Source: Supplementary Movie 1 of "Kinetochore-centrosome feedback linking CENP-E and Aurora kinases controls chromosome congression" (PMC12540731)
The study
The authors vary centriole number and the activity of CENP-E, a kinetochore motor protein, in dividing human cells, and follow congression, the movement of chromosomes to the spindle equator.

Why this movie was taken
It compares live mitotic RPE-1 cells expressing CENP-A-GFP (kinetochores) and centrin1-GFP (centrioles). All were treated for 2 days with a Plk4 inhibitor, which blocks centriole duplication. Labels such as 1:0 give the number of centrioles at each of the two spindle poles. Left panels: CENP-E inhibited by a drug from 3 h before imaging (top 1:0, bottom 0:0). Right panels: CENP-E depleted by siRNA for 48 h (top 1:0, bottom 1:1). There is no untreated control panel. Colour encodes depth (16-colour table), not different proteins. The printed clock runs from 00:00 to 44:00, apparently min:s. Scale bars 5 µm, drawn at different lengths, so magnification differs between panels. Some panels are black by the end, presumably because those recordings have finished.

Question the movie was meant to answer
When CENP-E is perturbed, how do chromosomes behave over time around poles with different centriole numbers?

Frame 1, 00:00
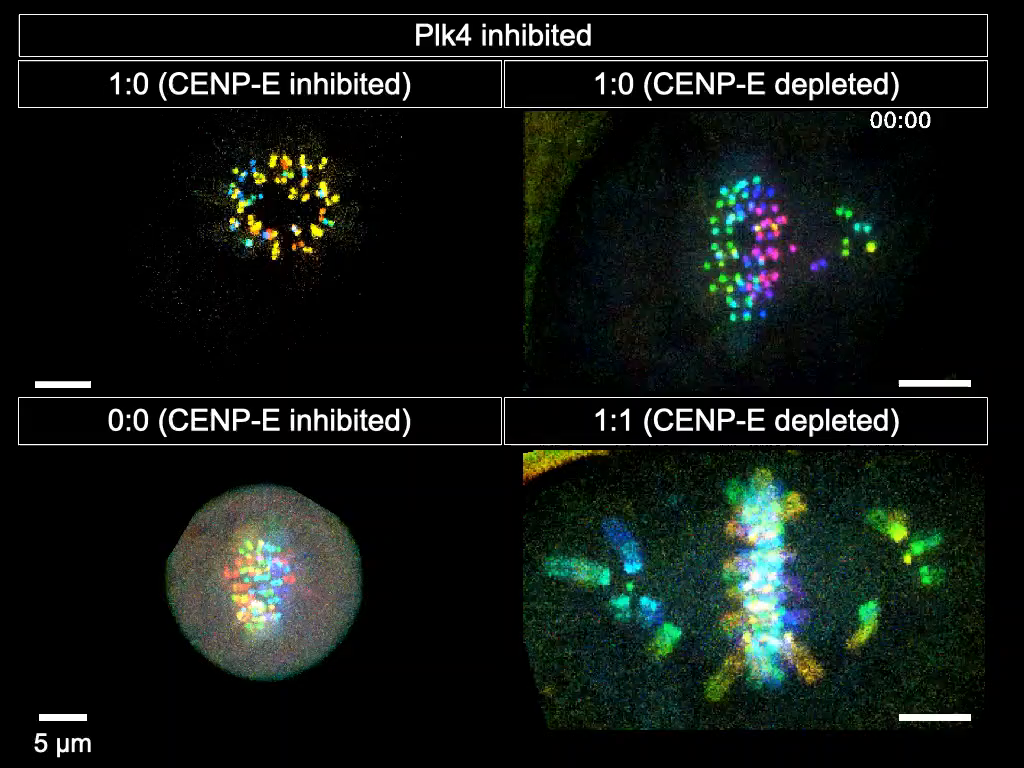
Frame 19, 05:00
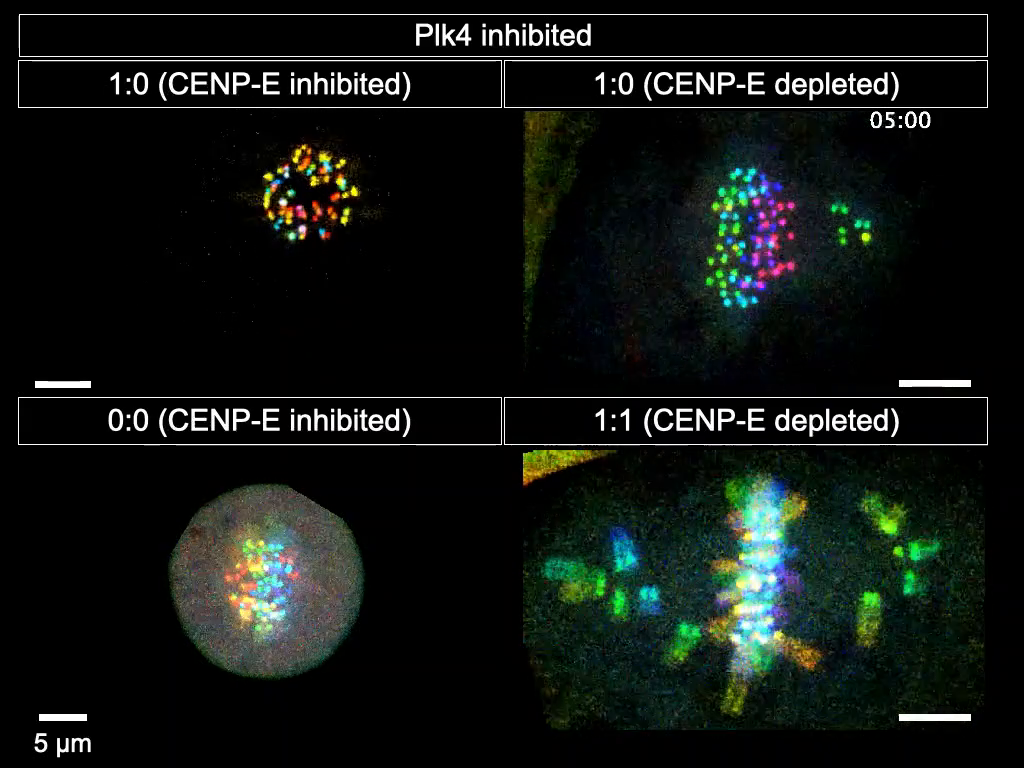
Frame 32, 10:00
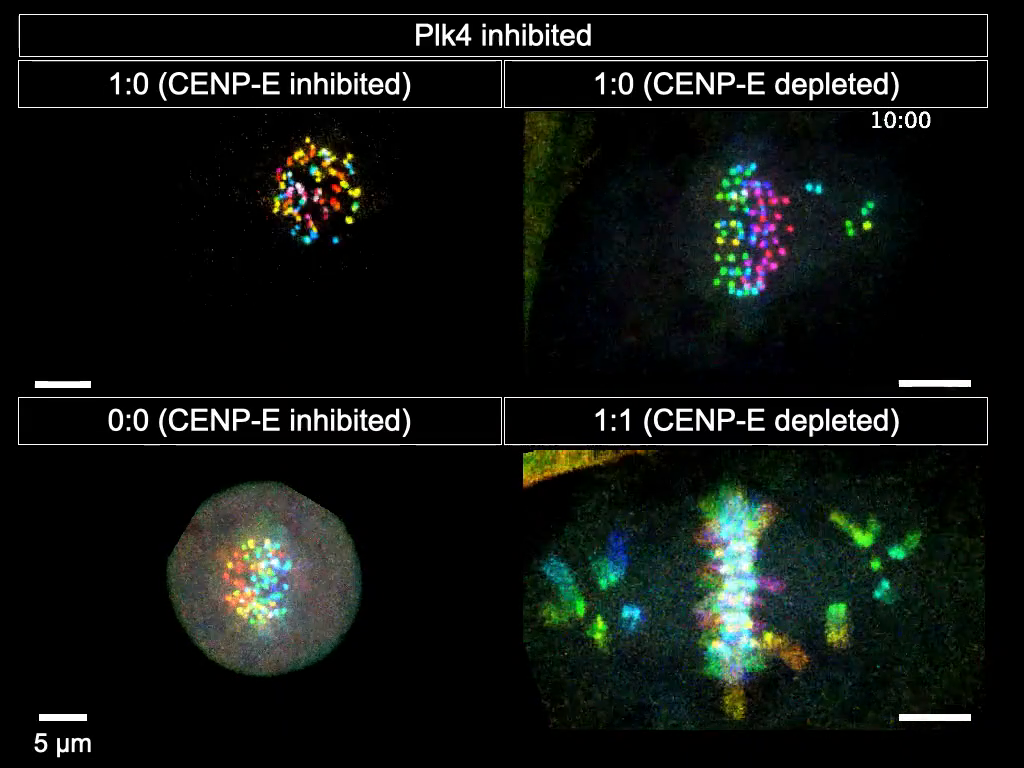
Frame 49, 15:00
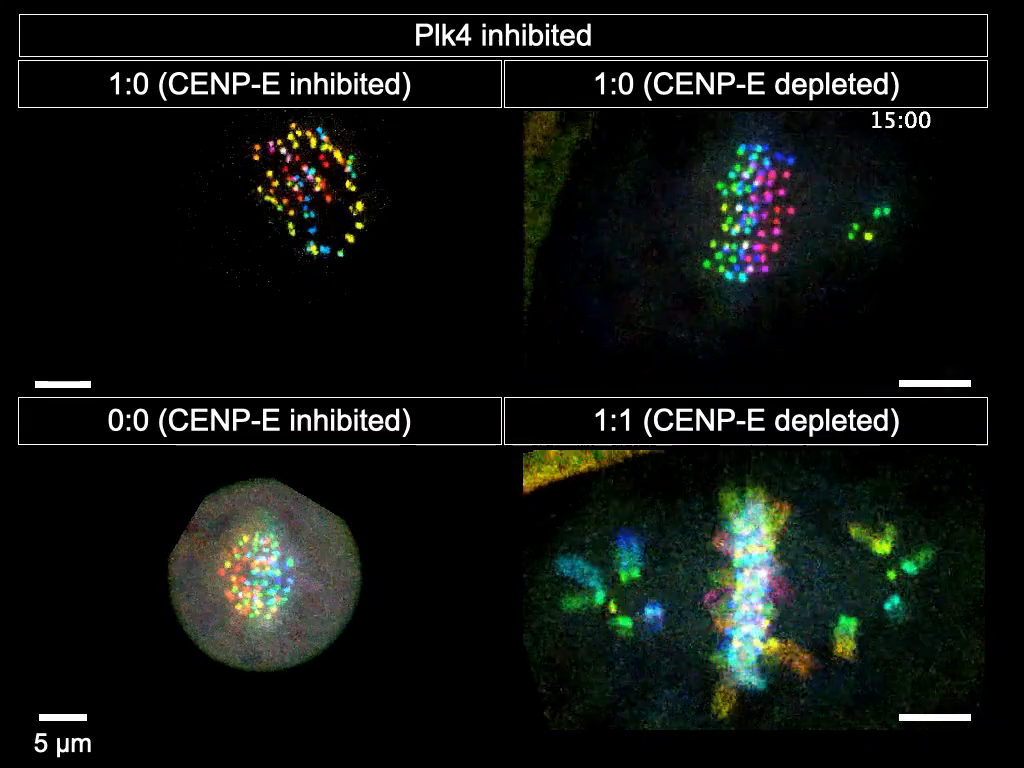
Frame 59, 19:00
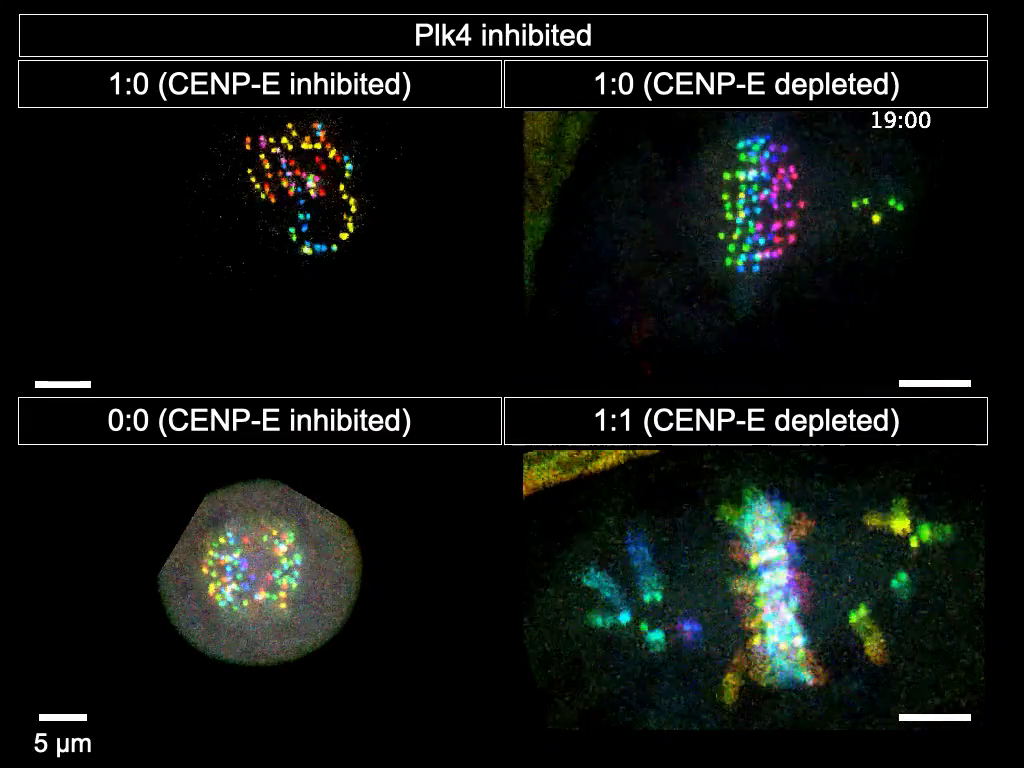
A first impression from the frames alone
Uncongressed chromosomes sit at only one pole of a shared cytoplasm, and none is lost toward the other pole in 26 min. Seen: every off-plate kinetochore pair lies on the side of the bright spot that is probably the single centriole. The opposite face of the plate stays free of stragglers through 26:00. Inference: both poles share the same CENP-E level, cyclin and mitotic age, so the one-sidedness points to a local property of the centriole-bearing pole, such as denser microtubules, higher Aurora A or stronger dynein capture. Alternatives: the acentriolar pole may have formed later and never captured chromosomes, or its chromosomes may have congressed before recording. The movie therefore does not separate different capture from different release.

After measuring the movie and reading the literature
Stranded chromosomes gather only at the centriole-bearing pole
In one dividing human cell lacking the motor CENP-E and with a centriole at only one spindle pole, all four straggling chromosomes seen over 26 minutes lay on the centriole side, which is the source paper's own main result shown in an example cell.

This movie cannot separate capture from release: it starts after the plate has formed, the acentriolar pole is unmarked, and there is no untreated 1:0 cell. What follows on cause comes from the paper.

Chromosomes near a spindle pole normally need the kinetochore motor CENP-E to reach the equator promptly. The movie shows one CENP-E-depleted cell with a centriole at only one pole. All four straggling chromosomes lie on the centriole side, and at 27 of 27 one-minute time points no kinetochore pair is found more than 3.8 µm from the plate on the other side; a lower threshold adds one isolated spot at three of them. The same detector finds objects on both sides of the 1:1 depleted cell. Two of the four chromosomes join the plate, by about 05:00 and 15:00, and two remain 6-10 µm away at 26:00. So the centriolar pole does release chromosomes, slowly. The plate is tilted in depth and the opposite pole probably lies near the stack edge, so something beyond it could be missed.

The source paper reports this as its main claim: about four polar chromosomes at centriolar and around one at acentriolar poles of 1:0 spindles, with longer residence at the former, and the same bias in fixed RPE-1 and U2OS cells. It ties persistence to Aurora A, about four-fold more active at centriolar poles, and to higher Aurora B and Knl1 phosphorylation, and its model blocks release at the centriolar pole.

Several of its own measurements are less tidy. Control 1:0 cells with working CENP-E are already one-sided five minutes after elongation. Residence at their centriolar pole and mitotic duration do not differ significantly between control and depleted 1:0 cells. Alisertib had no effect, and Hec1 phosphorylation appears not to differ between the two pole types. All 1:0 spindles begin monopolar, and the washout control used cells with centrioles at both poles. A reviewer raised dominant capture and the authors concede differences in position and movement. I infer that arrival contributes to the count while slow release explains persistence. One-sidedness is also not absolute: the depleted 1:0 cell in Fig. 1c has one pair on the other side.

The bias toward older centrosomes (Gasic 2015) is a different effect, lost under partial CENP-E inhibition. The observation is real and already in the source paper; nothing new remains.

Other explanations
1. Unequal arrival: 1:0 spindles start monopolar for 10-50 min and chromosomes begin near the single centriole (inference). For: the 1:0 control asymmetry in Fig. 1d. Against as sole cause: forced monopolarity in 2:2 cells did not change polar chromosome number, though that test has centrioles at both poles. Contributor 0.75, sole cause 0.12.

2. Acentriolar-side stragglers congressed before recording. Fits short residence there (about 10 min in depleted cells, read from Fig. 1e). Recording starts with a formed plate, so untestable here. About 0.5.

3. Missed in depth: opposite pole probably near the stack edge. About 0.1 for this cell; cannot explain the paper's fixed-cell counts.

4. Microtubule density: STED shows no substantial difference except missing astral microtubules at acentriolar poles. Contributor about 0.2.

5. Centrosome age: the bias disappears under partial CENP-E inhibition in RPE1. About 0.05.

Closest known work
PMC12540731 (source, opened; nearest): same movie, count and interpretation. Nothing is left as new.

PMC12540835 (companion, opened): Aurora A or B inhibition allows congression without CENP-E; the passages read do not compare poles with and without a centriole.

PMC4579388 (Gasic 2015, opened): unaligned chromosomes biased to the old centrosome; differs because both poles have centrosomes and the bias is lost under partial CENP-E inhibition.

PMC4536468 (opened; search terms hit only its reference list, abstract seen): unequal centriole numbers offset the metaphase plate; no polar chromosome count under CENP-E loss seen.

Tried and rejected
Repeated frames: 82 frames are 27 real images; the finding is unchanged. 
Weak detection: threshold 15 gave no left-side pair; threshold 10 only scattered spots. 
Detector blind to the left: rejected by the 1:1 panel. 
Depth truncation: not excluded, thought unlikely. 
Cropping: several µm of visible cytoplasm on the acentriolar side throughout. 
1:0 inhibited panel as a second case: no clear pair of poles.

